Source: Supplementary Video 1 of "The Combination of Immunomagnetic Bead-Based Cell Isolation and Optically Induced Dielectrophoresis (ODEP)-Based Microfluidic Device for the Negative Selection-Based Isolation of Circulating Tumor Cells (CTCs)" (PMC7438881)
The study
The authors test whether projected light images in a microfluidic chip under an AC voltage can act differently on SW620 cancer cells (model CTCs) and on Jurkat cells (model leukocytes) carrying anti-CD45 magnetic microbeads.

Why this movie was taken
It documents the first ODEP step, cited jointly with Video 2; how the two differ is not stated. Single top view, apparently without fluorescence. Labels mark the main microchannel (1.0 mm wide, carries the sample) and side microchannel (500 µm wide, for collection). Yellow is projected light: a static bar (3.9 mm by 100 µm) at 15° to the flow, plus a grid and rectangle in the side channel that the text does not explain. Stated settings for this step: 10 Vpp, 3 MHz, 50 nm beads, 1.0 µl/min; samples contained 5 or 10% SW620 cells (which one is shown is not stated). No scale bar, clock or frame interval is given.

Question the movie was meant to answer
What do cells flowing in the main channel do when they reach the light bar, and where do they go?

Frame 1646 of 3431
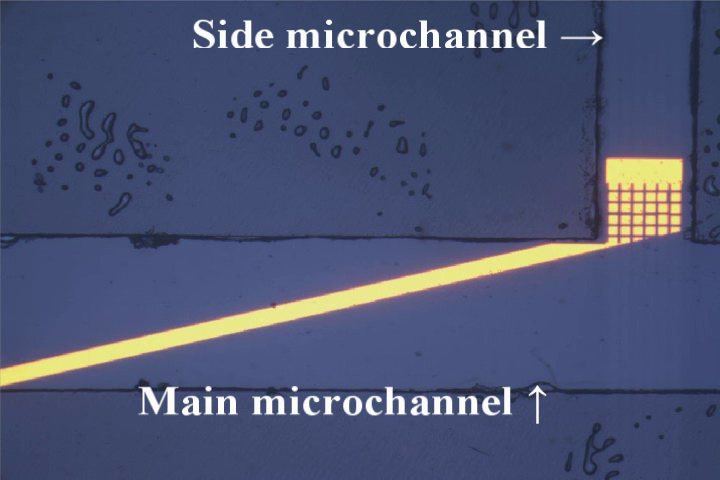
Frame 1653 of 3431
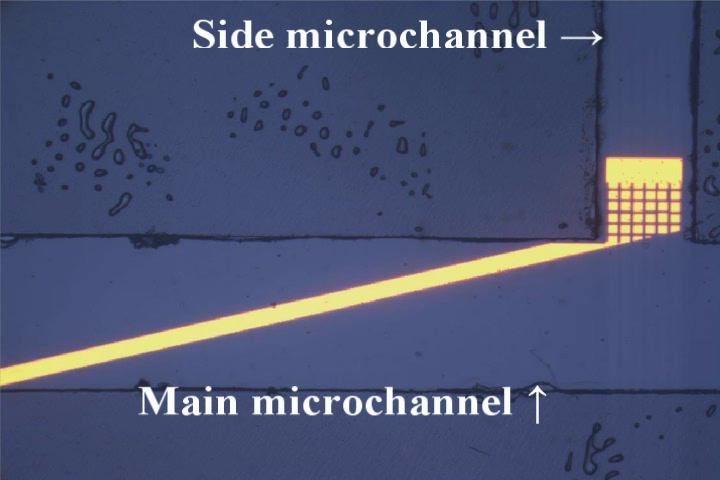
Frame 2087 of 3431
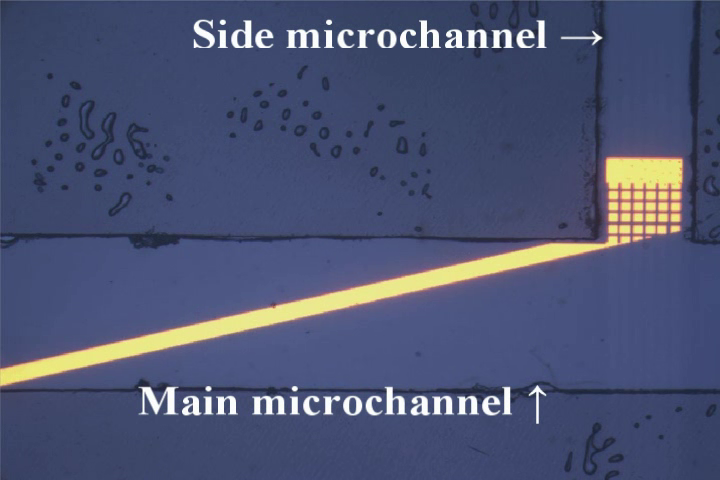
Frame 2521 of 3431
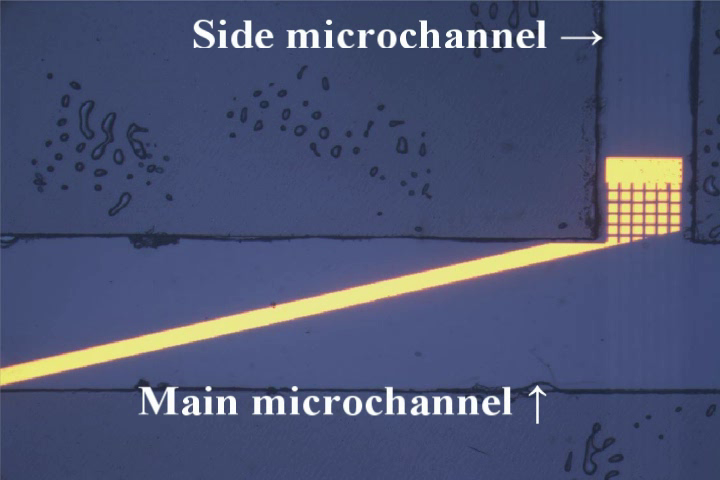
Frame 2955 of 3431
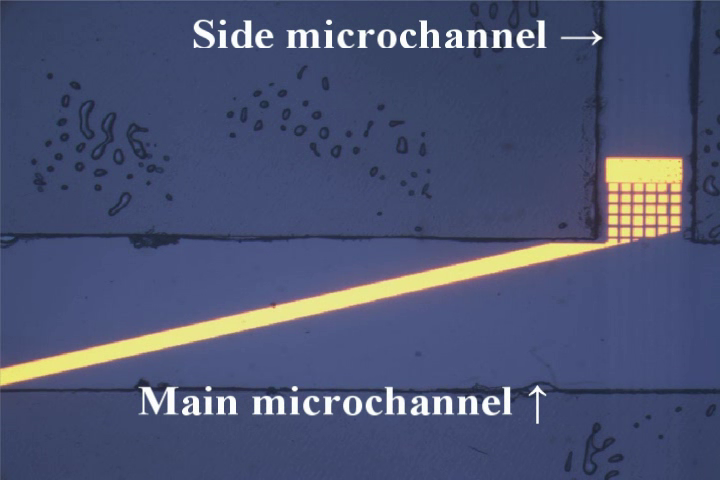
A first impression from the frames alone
Steered cells stop being handed over to the grid although the light there is unchanged. Seen: between about frames 700 and 1560, cells riding the bar's downstream edge passed onto the grid. From about 1560 some left the edge short of it, and after about 1800 every rider that was followed was lost past the mouth. Loss begins where the channel wall cuts the bar to a narrower lit strip, but that strip was there throughout, so geometry sets the weak point without explaining the timing. Inference, several candidates: a slow inflow to the side channel early on may have stopped as reservoir levels equalised; the voltage or photoconductive layer may have drifted; late riders may be a different subpopulation; or cells may have lost ions during minutes in low-conductivity medium, which is known to weaken their dielectrophoretic response. Cells lost here had already passed the selection step, so this would lower recovery without lowering apparent steering.

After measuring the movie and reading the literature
One stuck cell derails those following it
In one recording of a chip that steers cells along a bar of light, a particle riding the bar, probably a cell, stopped for good near the exit, and of the next 17 riders whose fate was read 16 left the bar there and missed the collection channel, against 2 of 31 before.

The light bar works as a rail: cells attracted to light ride its downstream edge to the side channel, where an upward-scrolling grid takes them. The first reader saw hand-over fail late and proposed inflow, voltage, subpopulation or ion loss. The failure is real; a cause not on that list is visible in the pixels. It could not be tested by intervention, and it happened once.

I straightened the bar edge and plotted it against time. Before frame 1550, 29 of 31 riders whose fate was read crossed the last stretch; afterwards 1 of 17 did. Counting only riders seen at least twice, 23 arrived and 22 crossed, against 14 and 1. The change is abrupt.

Where riders now leave, a dark spot has appeared. Traced back, it is a rider: at x=557 in frame 1549, at 568 in frame 1555, and there to the end within 0.4 px. At first its contrast equals that of ordinary riders. The next cell slows behind it, steps sideways and is carried off. No comparable new spot exists along 450 px of edge. Later riders keep pace until about 10 px away, then their steps halve, from 9 to 4.5 px.

Some results cut the other way. Two early riders slid off in the same stretch with no spot present, so the narrowing bar end is a weak place in itself and the obstacle probably acts together with it. One rider got past. The inflow test is inconclusive, with few tracks.

Other causes fit less well. Bar light is constant. Riders and free cells are slightly slower later, not faster. Rider numbers do not fall along the bar before this point, as a weakening trap would predict. Video 2, with a similar wall-cut bar and no stuck spot, shows no loss at the bar end (61 riders before, 64 beyond).

That the particle is a cell, that it adhered, and how it ejects followers are inferences. The gap at closest resolved approach, about 22 um, and the even spacing of collected cells suit dielectrophoretic repulsion, published for microspheres, including escape from a light spot (PMC12245005). But 9 of 731 early rider pairs were closer than 6 px, and contact or flow deflection remains possible.

None of the five figures, the supplement text or the passages read mentions it. It is a single fouling event of a known kind, useful to chip designers, and no evidence that the cells changed.

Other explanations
1. Narrow bar end alone (about 0.02 as full cause). For: 2 of 31 early riders slid off there without an obstacle. Against: 29 of 31 crossed it, and Video 2 shows no loss at its own wall-cut end. Probable contributor.
2. Side-channel inflow stopping (about 0.03). Weakly tested: free-cell slope near the mouth was -0.033, -0.016, -0.029 before and +0.009, -0.023 after, errors 0.01-0.03, 2-11 tracks each. The +0.009 in 1550-2000 is in the direction this rival predicts but within error. Against: riders stall before leaving, at one point upstream of the mouth.
3. Voltage or photoconductor drift (about 0.03). Against: bar light constant; rider count does not fall along the bar before x=545. Of 22 late edge tracks 2 shift off mid-bar, of 59 early ones 9 (includes linking errors), so no rise. A local photoconductor fault at that spot is not excluded, but a rider is seen to stop there first.
4. Faster flow (<0.02). Riders 1.28-1.53 px/frame after vs 1.30-1.69 before; free cells 1.50-1.52 vs 1.57-1.77: slower, not faster.
5. Different subpopulation or ion loss (about 0.02). Not directly testable here. Last early passer and first loss are ~60 frames apart; speed hardly differs.
6. Imaging artefact (<0.01). Spot is in raw frames and separate medians, at one place only.

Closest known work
Nearest: PMC12245005 (opened, passages). In optoelectronic tweezers, particles under the same DEP force repel, also under positive DEP; two spheres driven together repel and one escapes its light spot. Same: ejection of a trapped object by a neighbour. Differs: microspheres steered on purpose, no stuck cell, no sorting yield.
PMC11914063 (opened, passages): colliding particles and overlapping light patterns cause escape from negative-DEP traps. Differs: beads, negative DEP, no static guiding bar.
PMC6266761 (opened, passages): same kind of platform; dark rings prevent unwanted adhesion between cells; recovery 81%. Differs: no blocked track.
PMC10745986 (opened, passages): ODEP sorting of CTCs with static bars; no blocked-track loss in the passages read.
PMC9758194 (abstract only): particles guided by engraved rails.
Left as new: one documented case of a stationary particle on an optical guiding bar, with 16 of 17 followers lost.

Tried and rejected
Repeated frames or jumps: none. Light drift: none. Flow change: slight fall. Side-channel inflow: inconclusive. Earlier stay of a spot at x=568: longest run 4 frames. My first wording called the two early off-edge events weak and probably stray; following them showed real losses, and the claim is narrowed. Some tracks jump to x 603-606 through grid flicker, so raw detections were used. The arrival count of 36 in a check is inflated by single-frame noise and was dropped. Nearest-neighbour values of 3-5 px in Video 2 were taken as double detections. Searches for a stuck cell or blocked optical track found none. Only every 6th frame was decoded.

